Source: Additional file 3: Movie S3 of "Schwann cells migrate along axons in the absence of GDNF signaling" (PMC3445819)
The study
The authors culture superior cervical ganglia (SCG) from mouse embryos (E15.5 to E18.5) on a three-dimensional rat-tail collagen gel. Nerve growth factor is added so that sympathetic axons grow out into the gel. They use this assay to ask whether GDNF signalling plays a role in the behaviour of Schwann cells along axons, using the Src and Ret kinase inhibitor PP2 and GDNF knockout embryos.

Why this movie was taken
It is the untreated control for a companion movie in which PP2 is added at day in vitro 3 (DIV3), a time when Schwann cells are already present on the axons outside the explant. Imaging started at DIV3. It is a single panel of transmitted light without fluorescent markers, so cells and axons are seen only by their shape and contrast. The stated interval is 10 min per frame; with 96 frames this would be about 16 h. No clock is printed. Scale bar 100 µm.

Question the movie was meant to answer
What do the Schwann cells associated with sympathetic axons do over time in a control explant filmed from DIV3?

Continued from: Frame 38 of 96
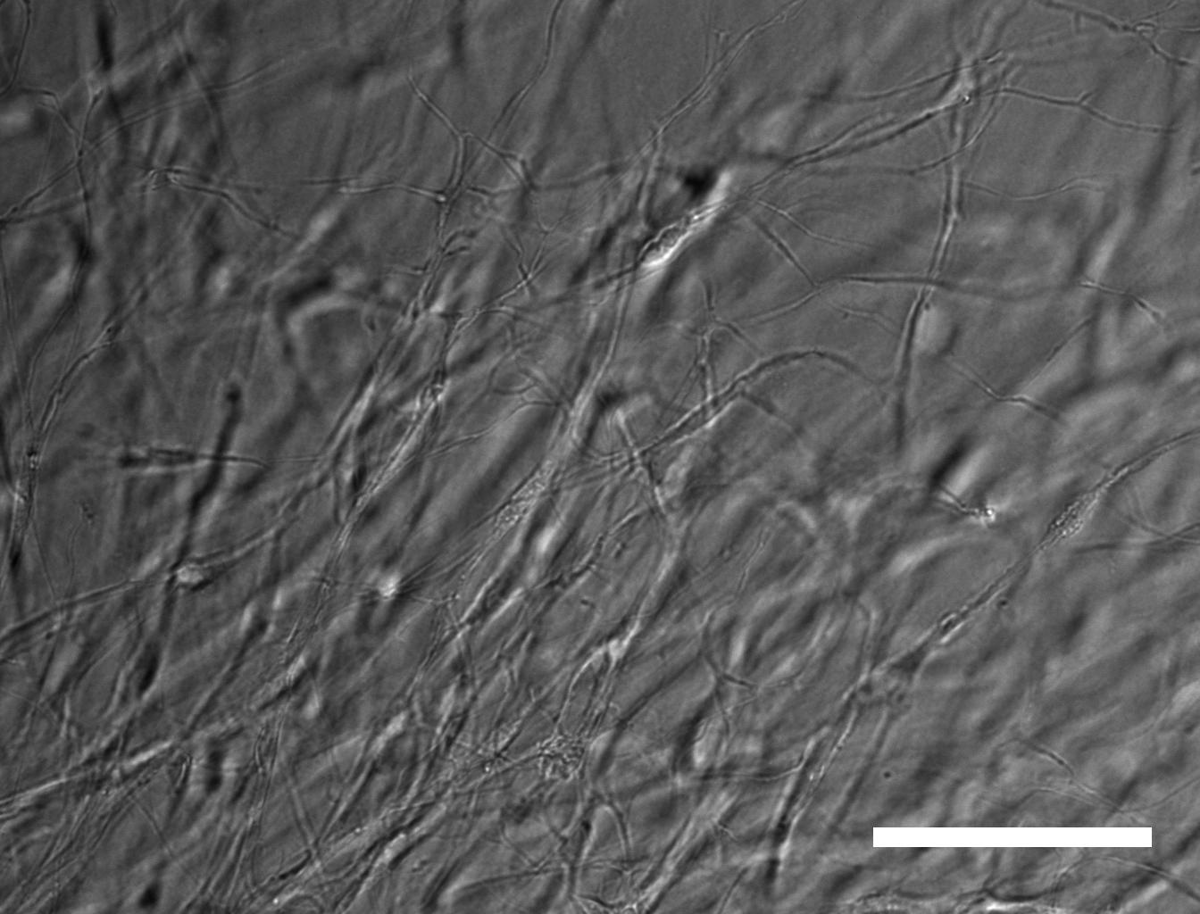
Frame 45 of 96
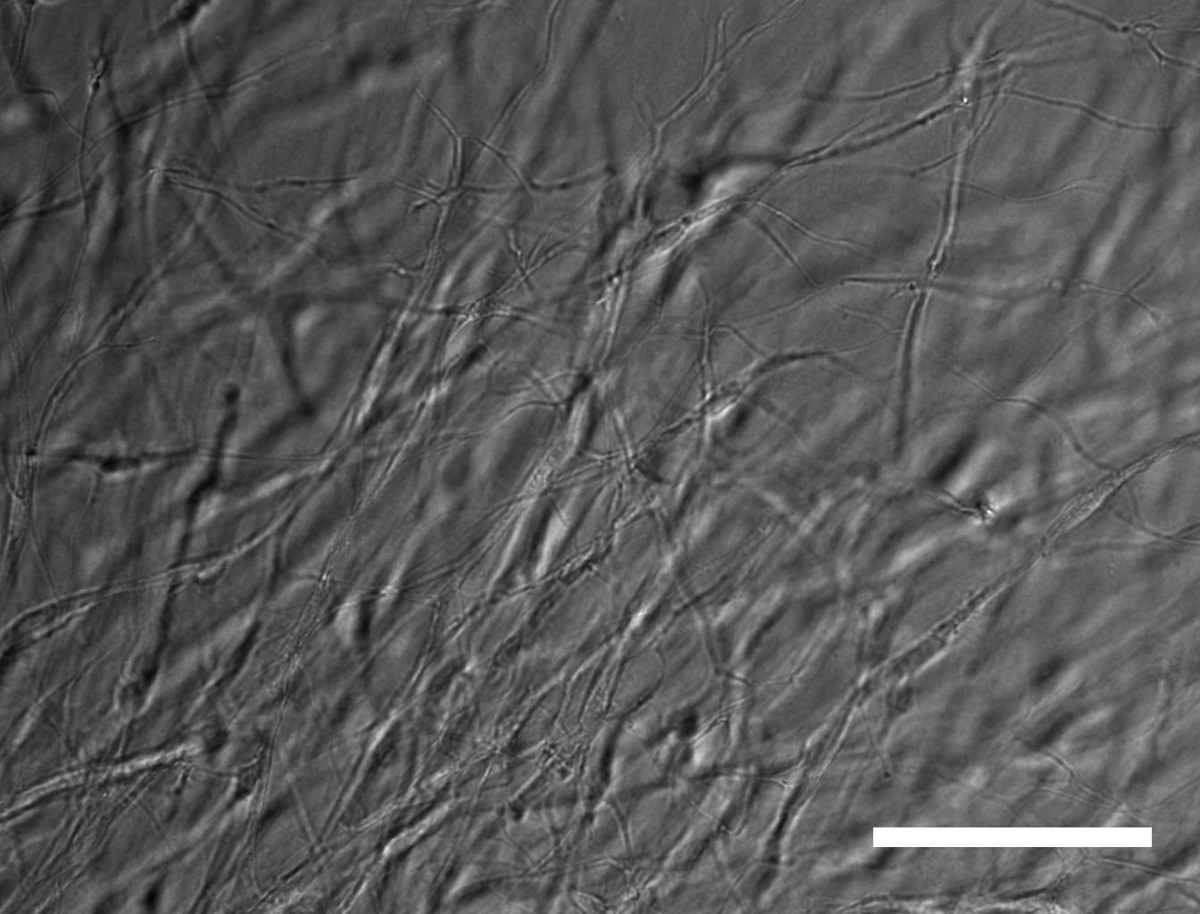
Proliferation now stands out: probable Schwann cells go through rounding, cleavage and re-spreading at several sites. The clearest, slightly out of focus between the distal bundles, draws in its spread body, becomes one bright sphere, then two adjoining spheres ten minutes later. Their centers move from about 8 to 9 µm apart over the next ten minutes, and the rounded form is gone ten minutes after that. Cortical actomyosin and a cleavage furrow, followed by renewed adhesion, would explain the sequence, with no debris to suggest apoptosis. Two rounded cells nearer the presumed ganglion also become paired or lobed and then re-spread, probably dividing; a third flattens without clear cleavage.

Migration is uneven. The right-hand spindle slims and barely advances, while a second cell behind it moves about 15–20 µm outward, mostly in the last half hour. On a crosswise fibre, a spindle withdraws a long process and thickens toward its other end, so movement is not strictly outward. Among the lower bundles, the beaded cell puts out thin processes within ten minutes and then lies flat with a few dark granules, so re-spreading after blebbing is now at least as likely as apoptosis.

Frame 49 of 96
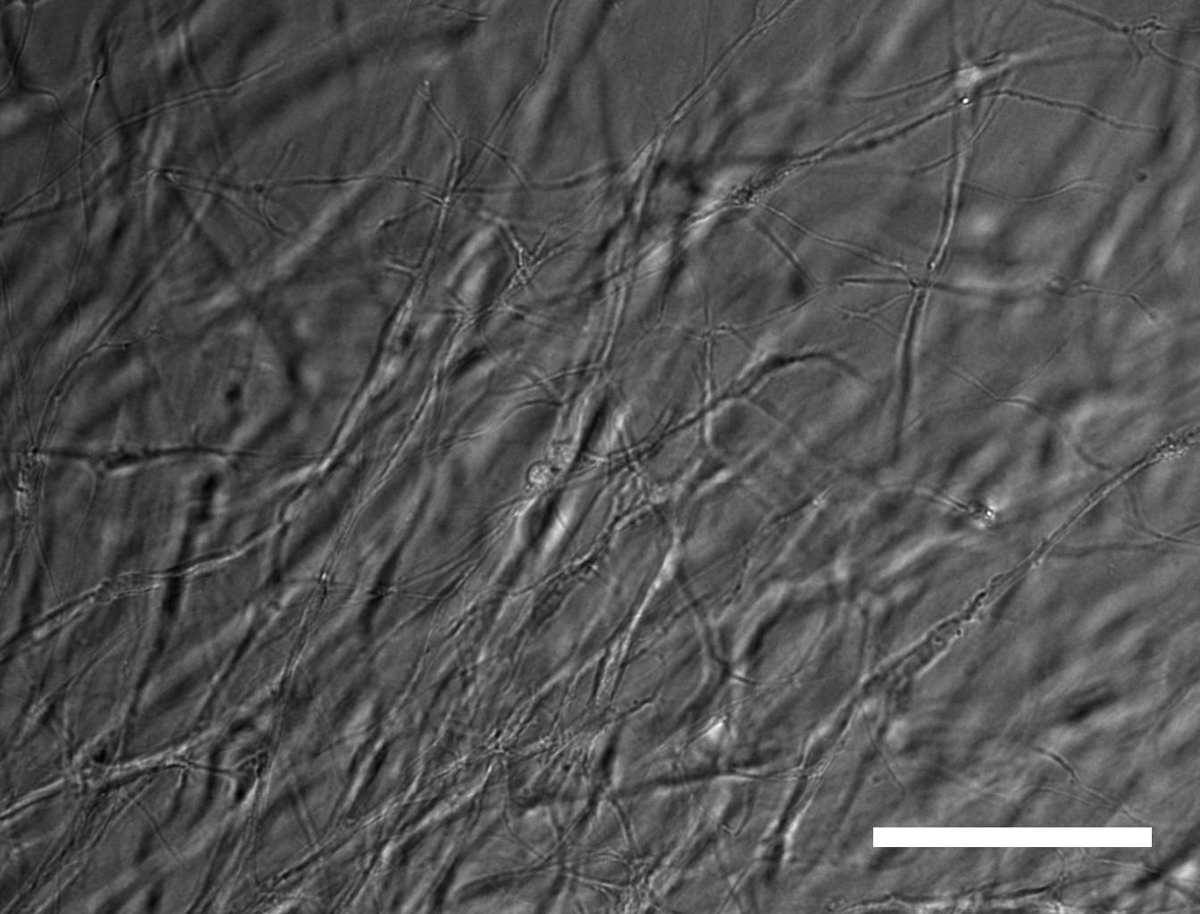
Probable Schwann cells on the same bundle now behave independently: one surges outward while its neighbour holds its place. The leading cell on the right-hand bundle, which had barely advanced before, gathers its spread body into a compact granular mass over about 20 minutes, then slides on, covering some 30–35 µm in 40 minutes, mostly in the second half. Behind it, only a thin bundle remains. The follower stays broad and granular with only a small forward shift, so the gap widens. Because they share a bundle, the difference probably lies in each cell's adhesion and actomyosin cycle rather than in bulk movement of the axons. Another granular cell, on the upper distal bundle, moves outward by roughly 20–25 µm.

Near the center, a flat granular cell rounds up over roughly ten minutes and keeps a bubbly, possibly lobed outline. Entry into mitosis is plausible, but blebbing in early apoptosis could look the same; neither clear cleavage nor fragmentation has followed yet.

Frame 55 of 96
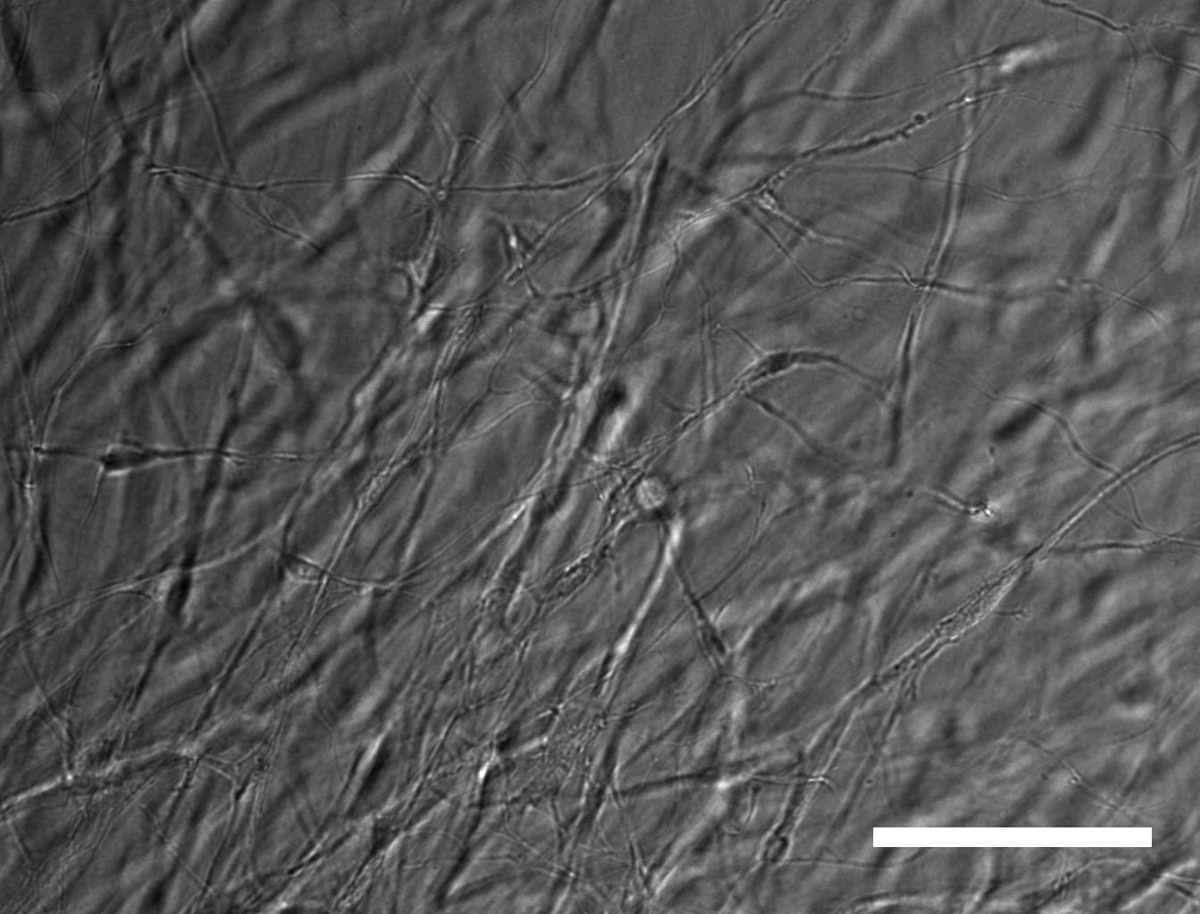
The two probable Schwann cells on the right-hand bundle stay uncoupled. The leader slides on out of view within about 20–30 minutes, while the follower advances only some 10 µm in an hour. It remains broad and granular, and late in the interval puts out a short side process, which suggests active exploration by actin protrusions rather than loss of motility.

At the upper distal branch point, an out-of-focus cell lengthens and glides outward at roughly 20 µm/h. Below the central branch point, a granular cell swells at a bundle junction and shifts about 10 µm back toward that branch point, so direction again varies between tracks.

The bubbly cell near the center loses its rounded form within 20 minutes; no clear debris remains, so re-spreading is likelier than apoptosis, though cleavage was not resolved. Close to the central branch point, another cell becomes a smooth sphere of about 11 µm within the last ten minutes, probably mitotic rounding, with no furrow yet.

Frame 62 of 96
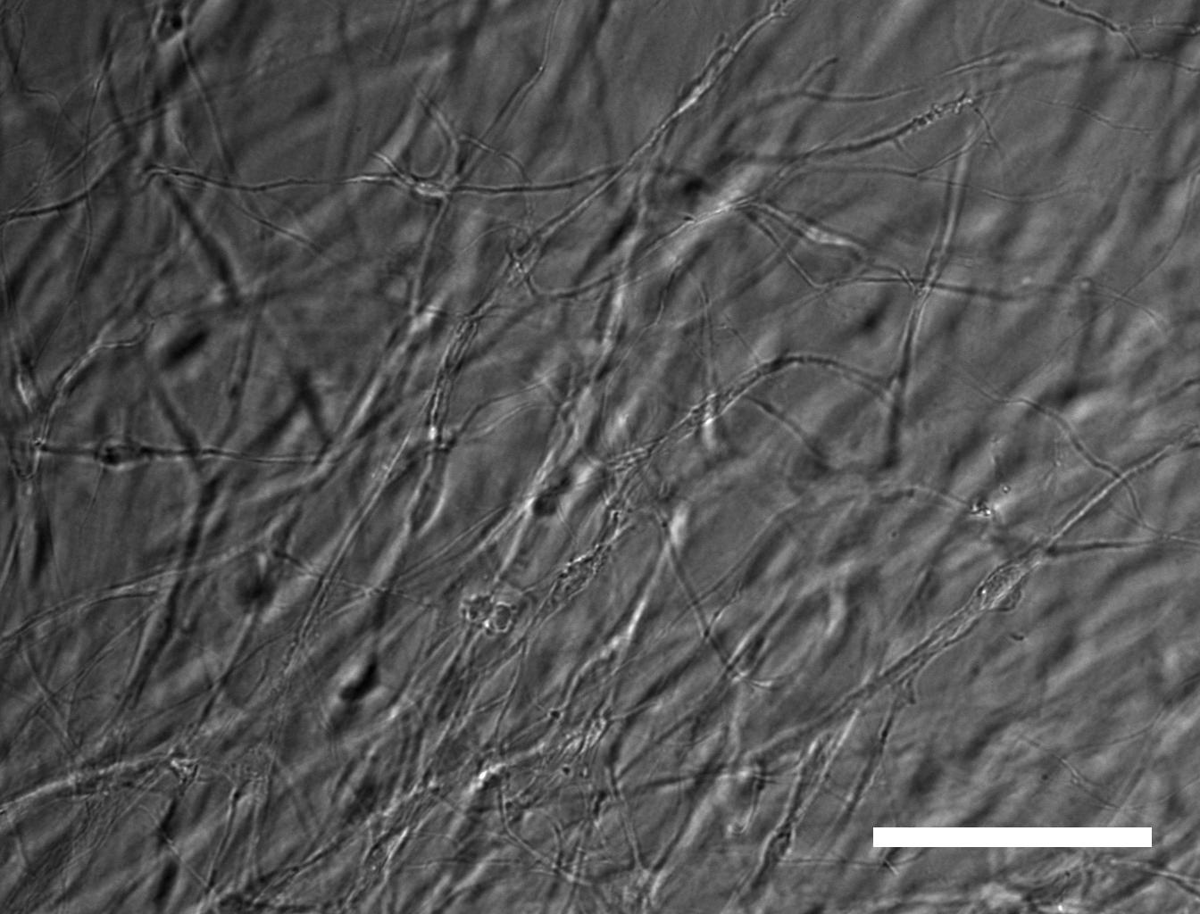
The axon-associated population divides at two sites, and the mitotic window is short. Out of focus, distal to the horizontal left fibre, a rounded cell becomes two bodies about 14 µm apart within ten minutes; ten minutes later they lie some 20 µm apart, and they keep separating. This is probably cleavage followed by sisters moving in opposite directions. Near the lower central bundles, a probable Schwann cell draws into a sphere about 15 µm wide within roughly ten minutes, then becomes two touching bodies ten minutes later. Rapid cortical rounding and an actomyosin furrow fit; the granular outlines leave blebbing possible until the pair re-spreads. The sphere beside the central branch point flattens within ten minutes into a granular, process-bearing form. It probably finished or abandoned rounding, but cleavage is not resolved.

The right-hand follower now surges some 15 µm in about 20 minutes, drawing its broad body into a compact oval, then holds. Pausing after compaction fits the adhesion–contraction cycle. Another cell at the upper fork enters the side branch and moves roughly 20–25 µm outward, so forks can redirect migration. On the arched distal fibre, the spindle disappears while granular thickening appears closer to the center, perhaps from inward sliding.

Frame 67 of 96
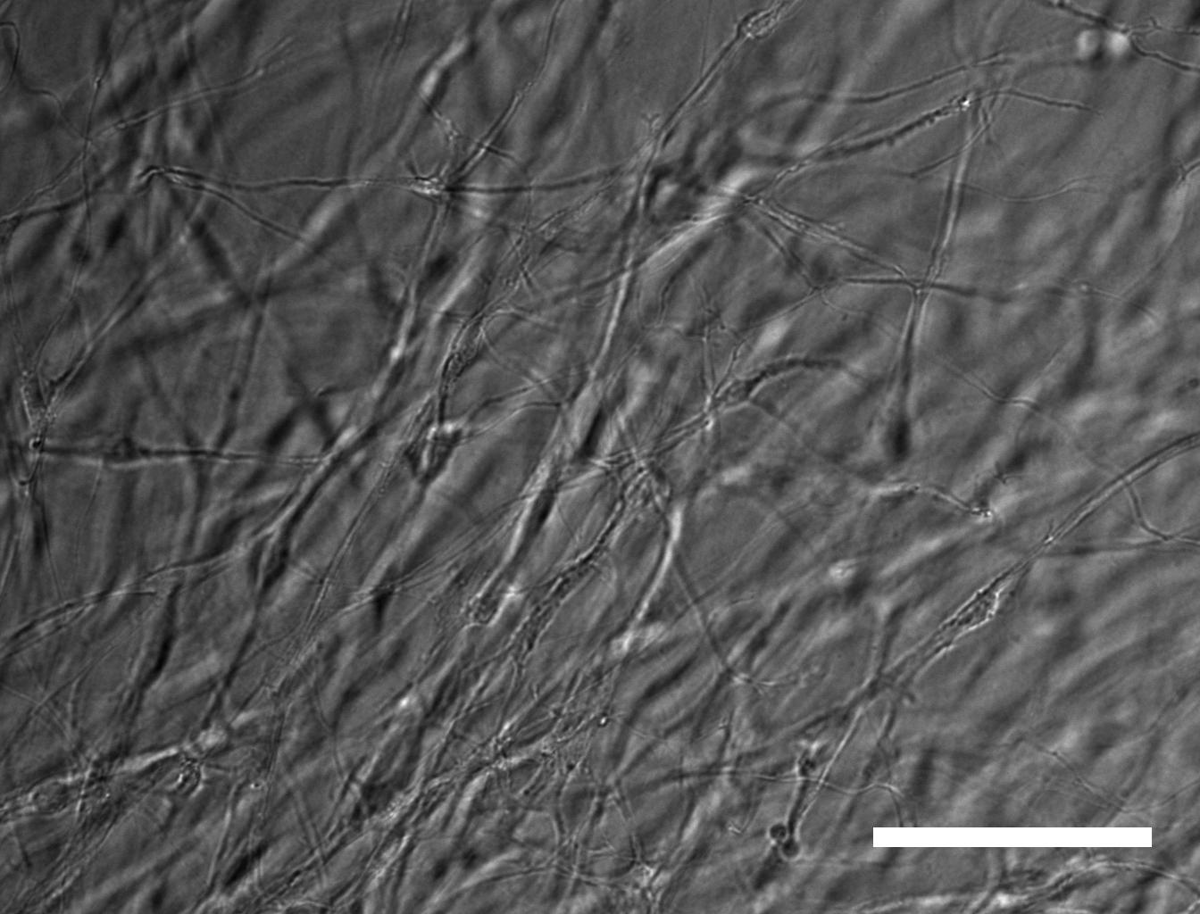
Proliferation peaks at several sites, and the pair in my last note now looks like a true division. The two bodies near the lower central bundles shrink and flatten against their axons within about 50 minutes, leaving no obvious debris. Among the lower bundles, another bright body becomes two about 10 µm apart within ten minutes. Nearer the presumed ganglion, a probable Schwann cell becomes a bright sphere, appears paired ten minutes later, then loses that form in the next ten. At the far distal edge, two out-of-focus spheres now adjoin, probably fresh daughters. The pair on the lower distal bundle is less certain: its bodies are only about 6 µm wide and stay rounded for 20 minutes, so blebbing in a dying cell is possible.

Migration continues alongside division. On the upper distal bundle, a spindle advances about 25 µm and compacts. The right-hand follower instead tapers and slips some 10 µm back, probably losing front adhesion, while its bundle stays in place. On the arched fibre, granular thickening extends outward again, so any inward sliding there was temporary.

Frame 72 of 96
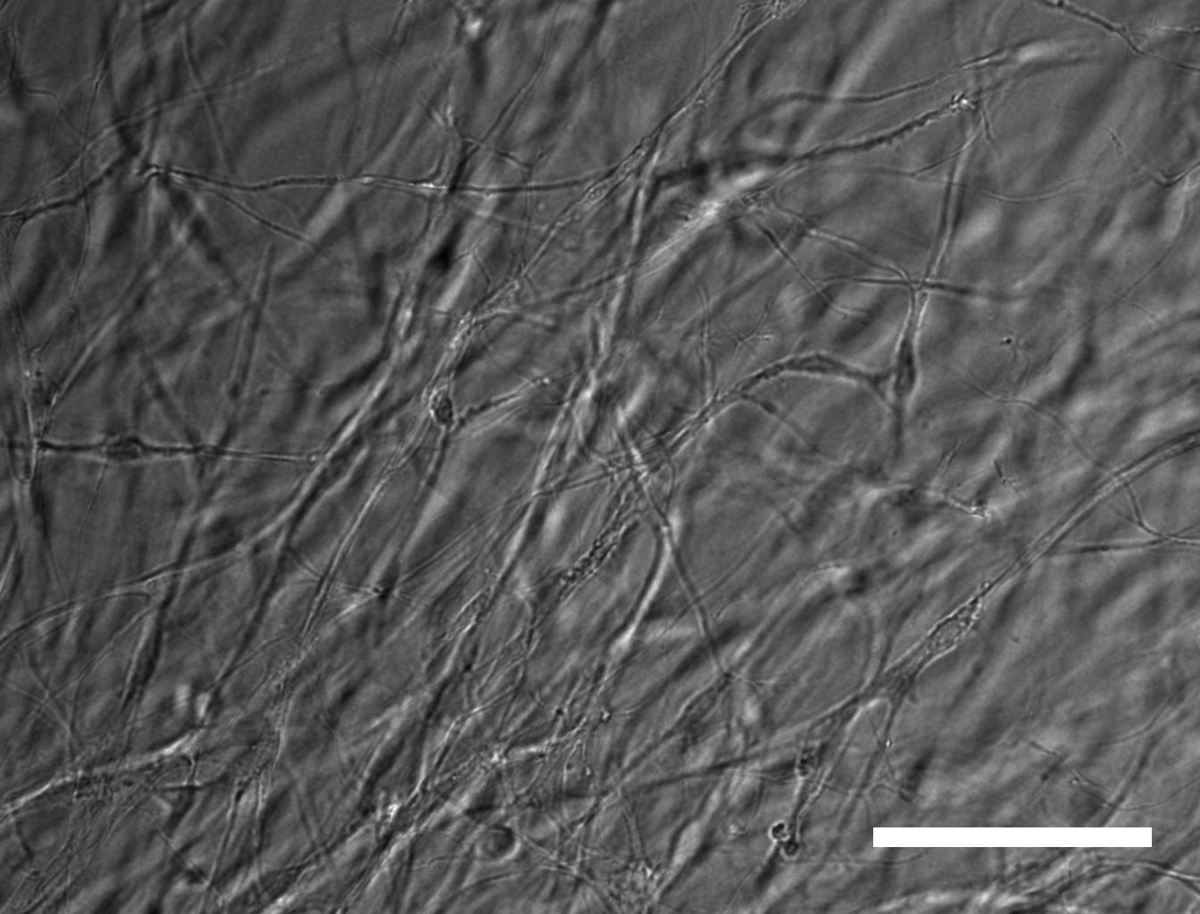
Division and migration continue together, and recently divided cells differ in how quickly they re-spread. The far distal spheres flatten within about 30 minutes without obvious debris, as expected of daughters regaining adhesion. Near the presumed ganglion, another probable Schwann cell becomes a bright, out-of-focus sphere, then two adjoining bodies within about 20 minutes, probably a new cleavage. A sphere of about 13 µm appears among the lower bundles, perhaps entering mitosis. By contrast, the small pair on the lower distal bundle stays rounded throughout, which weakens division as the explanation and makes a dying cell more likely, though it has not fragmented.

On the vertical distal bundle, a spindle slides some 20 µm outward. It joins a thickened process from the arched fibre within 10–20 minutes, and the link persists, so the two probable Schwann cells may have made contact. Left of center, a triangular cell thins, then compacts into an oval further out, consistent with migration or early mitotic rounding. The right-hand follower stays nearly in place.

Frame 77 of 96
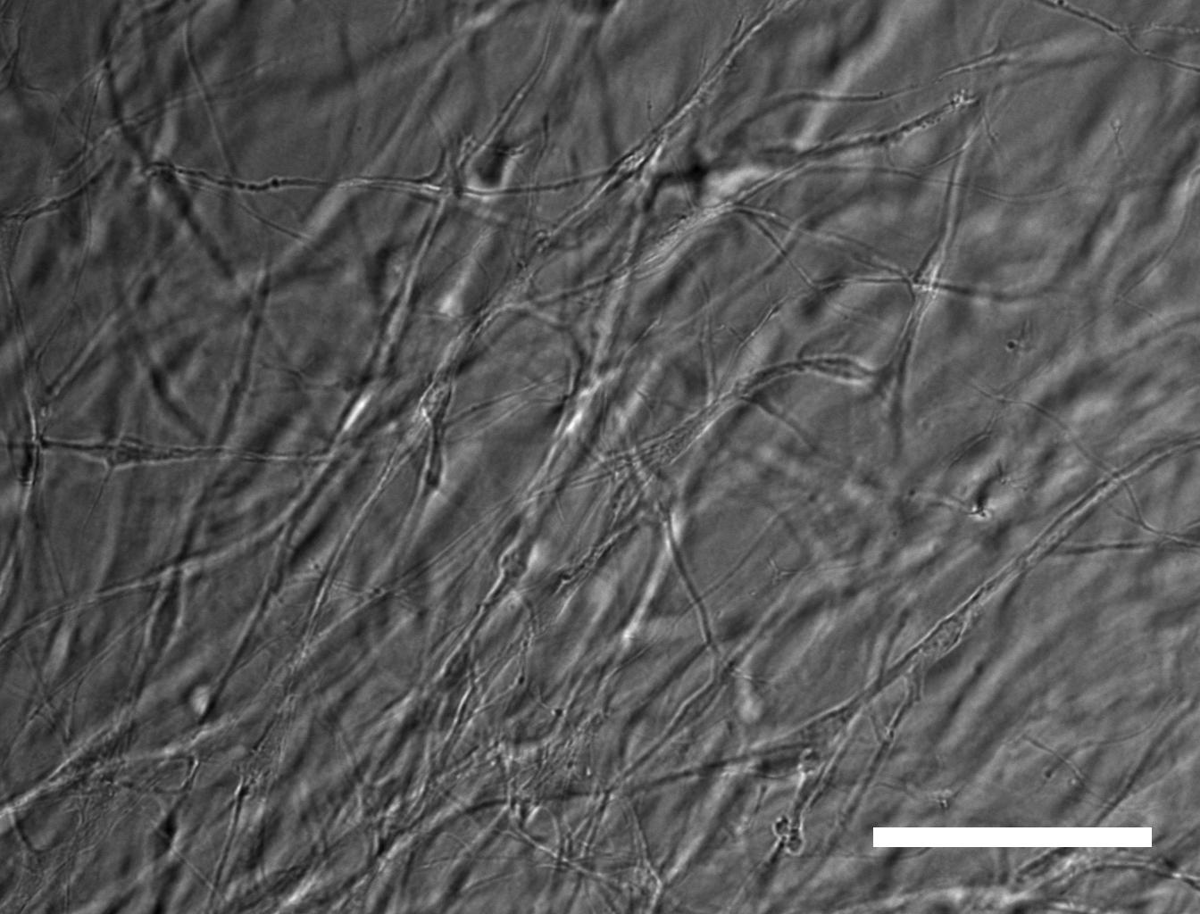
The probable Schwann cells keep spreading outward, and contact between them looks brief rather than binding. On the vertical distal bundle, the spindle moves a further 25–30 µm outward to the next fibre crossing, while the arched-fibre cell ends in a blunt, granular tip. The contact I suggested earlier was therefore temporary, if it formed at all. Left of center, the oval cell withdraws its process from a side branch over about 40 minutes, passing through a beaded stage, as a second spindle comes up behind it. Withdrawing competing adhesions probably commits the cell to one track. It has not divided, so the mitotic reading weakens.

An out-of-focus cell near the arched fibre rounds, then elongates within about 20 minutes, but no cleavage is resolved. The sphere among the lower bundles loses its form without clear debris, fitting re-spreading or defocus. The small lower distal pair becomes more irregular yet stays rounded, which further favours a dying cell. The right-hand follower slims and slips slightly inward.

